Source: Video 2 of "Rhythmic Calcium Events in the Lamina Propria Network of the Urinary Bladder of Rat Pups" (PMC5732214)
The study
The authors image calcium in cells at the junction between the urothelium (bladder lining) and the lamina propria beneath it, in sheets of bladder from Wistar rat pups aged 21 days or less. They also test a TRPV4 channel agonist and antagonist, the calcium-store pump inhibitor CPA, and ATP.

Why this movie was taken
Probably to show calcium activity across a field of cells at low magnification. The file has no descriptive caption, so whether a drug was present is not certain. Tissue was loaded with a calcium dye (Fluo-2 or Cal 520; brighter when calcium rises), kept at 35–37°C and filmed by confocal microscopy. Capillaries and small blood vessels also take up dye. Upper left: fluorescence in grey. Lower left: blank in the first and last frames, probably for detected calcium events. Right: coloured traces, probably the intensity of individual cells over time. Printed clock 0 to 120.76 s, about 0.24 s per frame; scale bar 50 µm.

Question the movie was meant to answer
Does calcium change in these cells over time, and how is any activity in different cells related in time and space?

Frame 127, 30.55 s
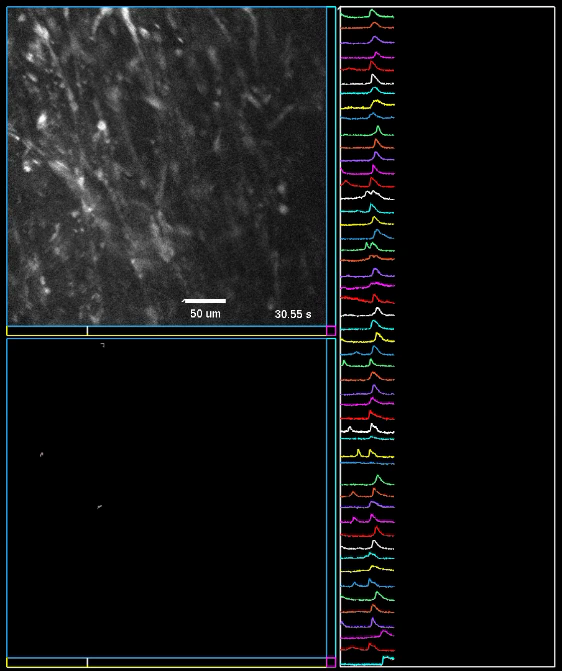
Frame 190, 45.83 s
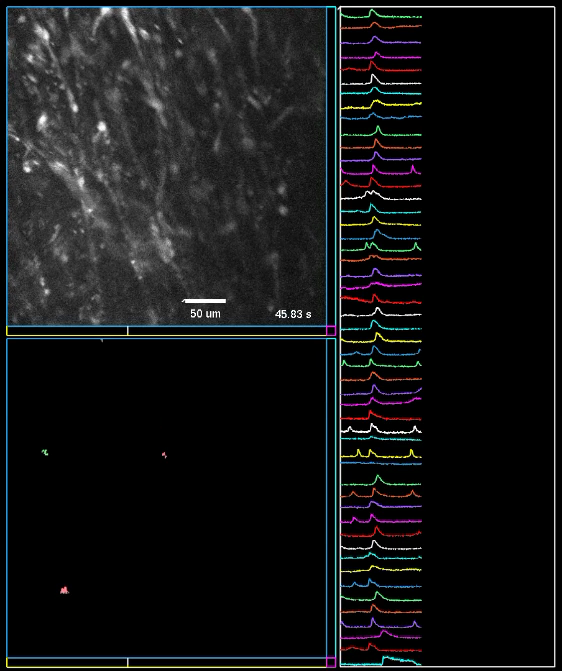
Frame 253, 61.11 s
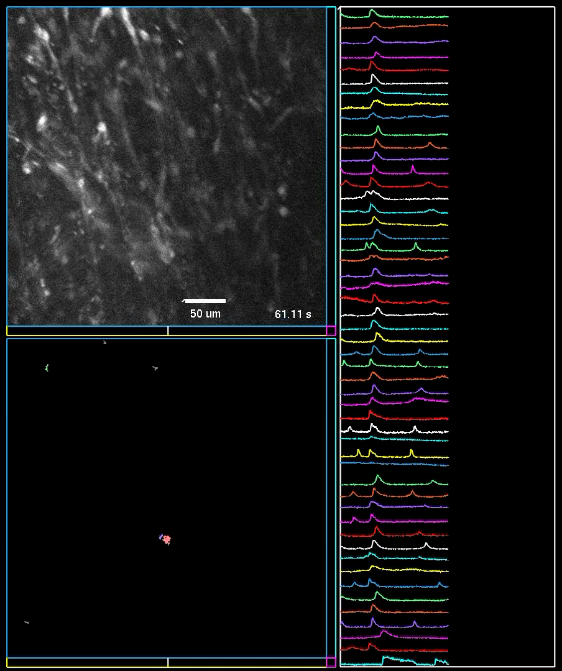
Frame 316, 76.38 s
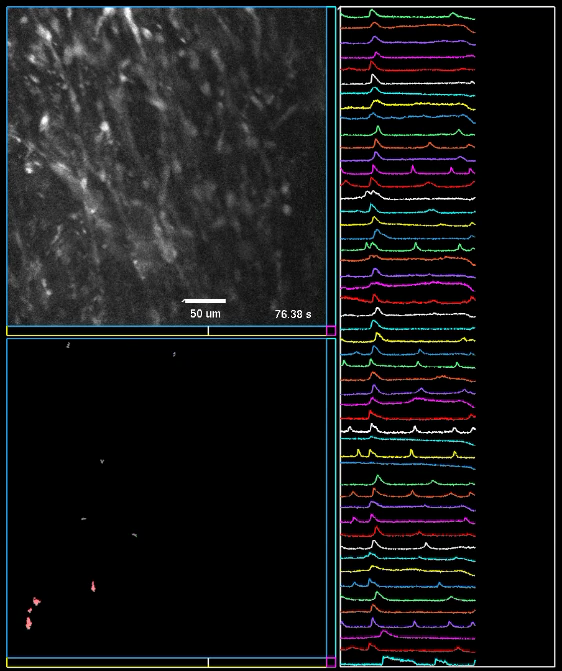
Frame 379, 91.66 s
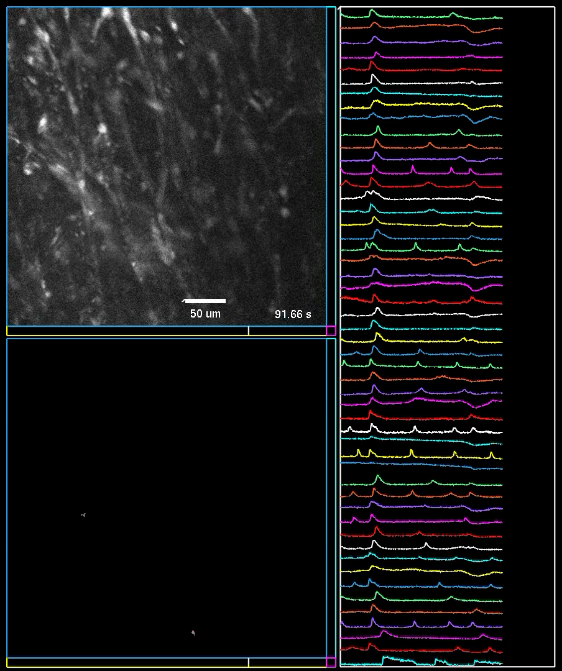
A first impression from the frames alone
Calcium waves cross the same tissue in both directions at about the same speed, too fast for a typical diffusion relay. The frames show three waves (about 16-23, 71-76 and 102-108 s). The first and third run one way and the second runs the reverse, all at about 65-70 µm/s. One fixed pacemaker inside the field cannot explain this. Known intercellular calcium waves carried by IP3 or ATP usually run at about 10-30 µm/s, and electrical or nerve conduction is far faster. The intermediate speed is therefore unusual. Inference: the layer may be a reversible excitable sheet, or may follow something else that moves at this speed, such as contraction of muscle below or ATP release triggered by stretch.

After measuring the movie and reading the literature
Two-way bladder calcium waves are already published
Three of three slow calcium waves in this one recording of rat-pup bladder tissue cross at about 62 to 65 micrometres per second, one of them in the opposite direction, but the paper itself reports that speed, the reversal and the comparison with slower known waves; the only extra is a small tissue movement towards each wave's source, whose cause is untested.

Do calcium waves cross this sheet in both directions at one unusual speed? Yes in three of three waves, in one recording, and the authors already say so.

After drift registration, three fronts sweep a field about 385 µm wide. Two enter from the bright left and one from the dim right. Half-rise fits give 61.7, 62.6 and 64.7 µm/s with overlapping intervals, and the second wave runs about 178° opposite. Two measurements cut against a tidy story: peak times give 56, 81 and 59 µm/s, so wave 2 is faster by that measure, and wave 2 is patchy at its far end. Moving a static image by the measured displacements produces only 6-16 passing points against 743-910 real ones, so in-plane motion did not make the waves; focus change was not simulated.

The source paper states 60-70 µm/s with variable direction. Figure 3 shows waves at about 17, 72 and 102 s, the third event reversed, with '65 µm/s' printed on it; those times match this movie, so it is very probably this recording. The Discussion makes the same comparison with slower, ~10-20 µm/s waves. All seven figures and the supplement were opened. The other movie is a copy of this one, so repetition is not testable.

The best explanation is a regenerative wave through a coupled tissue, entered from either side. What carries it is untested: no gap-junction, purinergic, nerve or contraction blocker was applied to the waves.

The first reader's alternative, that calcium follows contraction, remains open. In three of three waves, landmarks that do not brighten move 1.8-3.4 µm towards the wave's source, reversing with the wave, against about 0.2 µm or less in quiet periods. Movement precedes local calcium in five of nine field zones and calcium precedes movement in none; four are indistinguishable, including the entry side of waves 1 and 3. Passive pulling by tissue nearer the source would give the same early movement, and net shortening (about 1%) appears in only two of three waves. So a mechanical pull travels with the waves; contraction and cause are not shown. A keyword search found no mention of it in the paper.

Intermediate, two-way speeds with contraction have precedent in embryonic mouse gut, about 30-360 µm/s, sensitive to Ca_V1.2, gap-junction and myosin-kinase inhibitors. The speed is fast for a typical IP3 or ATP relay, but not unprecedented. The finding is real, already published, and scores low.

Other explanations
1. Calcium follows a travelling contraction (residual muscle, vascular muscle or contractile myofibroblasts), about 40%. FOR: source-ward movement in 3 of 3 waves, sign reversing; half-displacement precedes half-rise calcium with a CI excluding zero in 5 of 9 field zones (wave 1 right -0.90 s; wave 2 left -1.98, middle -0.76, right -0.57; wave 3 right -0.87), and calcium precedes movement in 0 of 9. AGAINST: 4 of 9 zones are indistinguishable from zero, including the entry zone in waves 1 and 3 (+0.05 s, CI -0.30 to 0.44; +0.25 s, CI -0.21 to 0.68); early far-side movement is expected from passive pulling; cross-field shortening occurs in 2 of 3 waves (-1.03%, CI -1.21 to -0.91; -0.87%, CI -1.14 to -0.70) but not wave 2 (stretch only, +1.22%). Contractile cells cannot be identified here.
2. Motion artefact, under 3%: motion-only simulation fails to make the waves. Focus change not simulated, but orderly reversing fronts beside non-brightening landmarks argue against it.
3. Drug wash-in or flow, under 5%: three transient fronts with a reversal. The clip carries no drug label.
4. Nerve-driven near-synchronous activation, about 5%: in guinea pig, nerve stimulation gave near-simultaneous transients (PMC3541194), unlike a 5 s sweep.

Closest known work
Nearest: PMC5732214 (source, opened): same waves, speed, reversal and comparison. What is left is only the source-ward tissue movement, 3 of 3 waves in 1 recording. 
Nearest independent: PMC11458798 (opened at passages): embryonic mouse gut calcium waves start at random points, run both ways at about 30-360 µm/s depending on stage, accompany contraction from E14.5, and are abolished or disorganised by Ca_V1.2, gap-junction and MLCK inhibitors. Same intermediate speed, two-way travel and contraction link; different organ and cell type. 
PMC12153901 (opened at passages): review giving the fastest intercellular waves as ~10-30 µm/s, but also 25-50 µm/s in extraocular muscle with local contraction. 
PMC3541194 (opened at passages): guinea-pig lamina propria interstitial cells asynchronous at rest, coordinated by nerve stimulation; no travelling front in the passages read. 
PMC13134435 (opened at passages): review; smooth muscle fascicles occur in lamina propria, no definitive interstitial pacemaker. Kanai et al. 2007, cited by the source, was not retrieved.

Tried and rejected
Duplicate or spliced frames (none). Video 1 as a replicate (same recording). In-plane motion as the source of the waves (rejected). My first draft said calcium leads movement by 0.5 s on the entry side in two waves; bootstrap intervals do not support that, so it is withdrawn. Column cross-correlation (a check failed on an unsupported argument) could be biased by brightening cells, so non-brightening landmarks were used instead; a check contained mistracked landmarks and is not used. Searches for independent lamina propria wave speeds found only the source.

